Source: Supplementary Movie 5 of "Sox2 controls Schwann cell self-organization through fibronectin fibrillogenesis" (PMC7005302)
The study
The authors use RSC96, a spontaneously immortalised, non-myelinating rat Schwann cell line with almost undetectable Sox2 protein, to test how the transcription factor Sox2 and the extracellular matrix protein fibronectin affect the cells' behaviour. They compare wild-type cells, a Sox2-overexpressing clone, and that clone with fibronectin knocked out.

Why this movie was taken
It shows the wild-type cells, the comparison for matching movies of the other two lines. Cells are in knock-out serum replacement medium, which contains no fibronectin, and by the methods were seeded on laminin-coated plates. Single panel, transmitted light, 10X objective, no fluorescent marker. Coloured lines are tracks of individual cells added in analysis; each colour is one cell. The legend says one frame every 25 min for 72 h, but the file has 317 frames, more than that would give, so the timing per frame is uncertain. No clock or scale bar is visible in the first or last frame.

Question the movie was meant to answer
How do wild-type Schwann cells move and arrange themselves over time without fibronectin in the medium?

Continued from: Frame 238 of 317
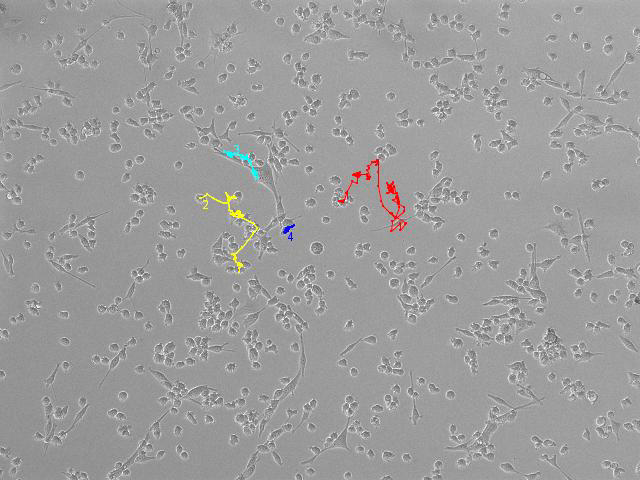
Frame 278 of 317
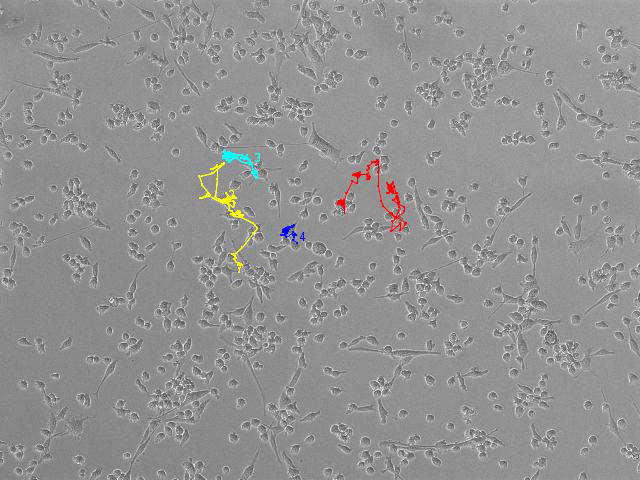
The large central star migrates again after a long pause. It holds its broad shape for about half of these 40 intervals (roughly 9–17 h), then narrows, and its body travels away from cell 3 by several ordinary cell diameters, leaving a long, thin process behind. A new front probably pulled the body forward while the old rear adhesion still held. A separate spindle remains where its process toward cell 4 had been, so I may earlier have mistaken part of a second cell for that process.

The tracked cells explore without settling on a direction. Cell 2 runs up toward cell 3's track, then loops back early to a site it had already visited and hovers there. Cell 3 hovers, then late on retraces its path. Cells 1 and 4 mostly jitter.

Alignment is also turning over: the curved chain below centre straightens and shortens, weakening my claim of durability, while a new chain forms at lower right and lasts through the later part. The granular round cell stays in place.

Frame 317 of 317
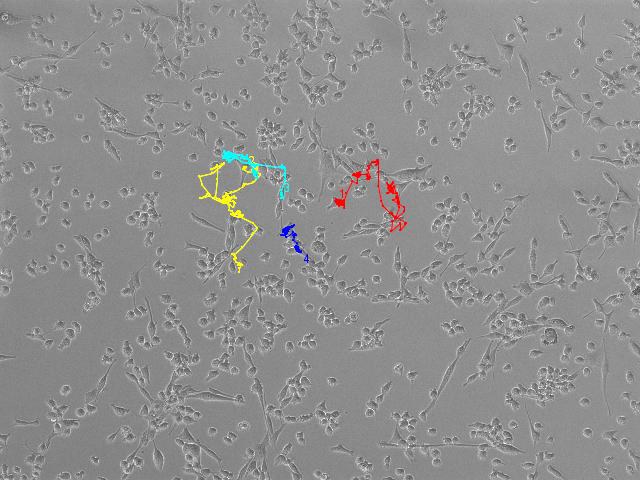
More cells polarise into long spindles, but the population still does not merge into one organised group. Over these 39 intervals (roughly 9–16 h), cells beneath cell 2's path become long upright spindles by mid-interval, and later long oblique ones appear lower right, probably as laminin adhesions mature. The dense lower-left cluster compacts, then opens into a loose network with spindles radiating from it, as if traction at its rim overcame cohesion.

Cells 2 and 3 relocate in the same early window, cell 2 into the site cell 3 vacates; cell 3 then moves on and pauses beside a spindle. Following, contact or a tracking swap could explain this. Cell 1 hovers, and cell 4 steps out, back and out again.

The star loses its long side process and turns upright with little net travel. The lower-right chain persists. By the end, wild-type cells show intermittent, weakly directed movement and remain scattered among small, reversible clusters and local chains, without field-wide alignment.

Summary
RSC96 cells grip the substrate, presumably laminin through integrins, extend actin-driven processes, and probably use actomyosin tension to move their bodies, while cell–cell adhesion pulls neighbours together. Times are uncertain (about 14–25 min per frame). At the start most cells were small and compact, with a few spindles and stars. By frame 12 (roughly 2.5–4.5 h) processes formed and retracted faster than most bodies moved, and one cell body travelled toward its group while its distal tip stayed fixed. Clusters then compacted, split and rejoined (frames 76–88, roughly 17–36 h). The central star ran about ten ordinary cell diameters by frame 128 (roughly 29–53 h), then paused. From frame 168 (roughly 38–70 h), tracked cells hovered, jumped and doubled back. Countable cell bodies rose from about 220 to 400 by frame 168 and 500 by the end (roughly 72–132 h), an undercount inside clusters. This is consistent with proliferation, although no division was clearly resolved. Long spindles were more numerous late, among clusters and short chains.

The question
Without fibronectin in the medium, these wild-type cells move individually and intermittently, with frequent turning and little lasting direction. They arrange themselves as scattered single cells, reversible clusters and local chains, without field-wide alignment or collective migration. Frames 78–88 show cluster turnover, and in frames 162–317 each of the four tracks stays within an area about 3–10 cell diameters across. In the matching movie of the Sox2 clone in the same medium, tracks are straighter and span about 20–30 such diameters in a dense, aligned sheet; that culture starts far denser, so density may contribute. The same wild-type line in maintenance medium starts with more spread cells, which suggests this medium limits spreading. The movie answers the question partly. Arrangement is clear, but motility rests on only four late tracks, chosen by unknown criteria, at least one with a jump that could be a tracking swap, and the time scale is uncertain. It cannot show whether the cells make their own fibronectin, or what Sox2 does by itself.

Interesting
First, clusters compact into tight balls although Sox2 is almost undetectable, then split and rejoin (frames 76–88, and again after 168). Sox2-independent adhesion may be enough for weak cohesion. Weak mutual repulsion is an alternative: in other work, Schwann cells lacking Slit2/3 lose contact inhibition of locomotion and form tighter, rounder, quieter clusters (PMC11052573). I am confident of the reversibility, not of the mechanism. N-cadherin blockade or calcium removal, with junction imaging, and added Slit2 would test these.

Second, a spread, polarised minority coexists with compact cells throughout, and spindles become more numerous late. This could reflect distinct cell states, matrix the cells deposit, or simply more cells. I am fairly confident of the rise in number, by eye, but not that their share of the population rises, since cell number more than doubled. Varying seeding density, conditioning plates with earlier cells, staining deposited matrix and following labelled cells would separate these.

Third, bodies advance toward anchored processes or leave long tails, and tracked cells pause before jumping. Adhesion release may limit speed. The body movements are clear; cell 1's jump is probably real, cell 2's less certain. Faster imaging of labelled paxillin and actin, with myosin or FAK inhibition, would test this.

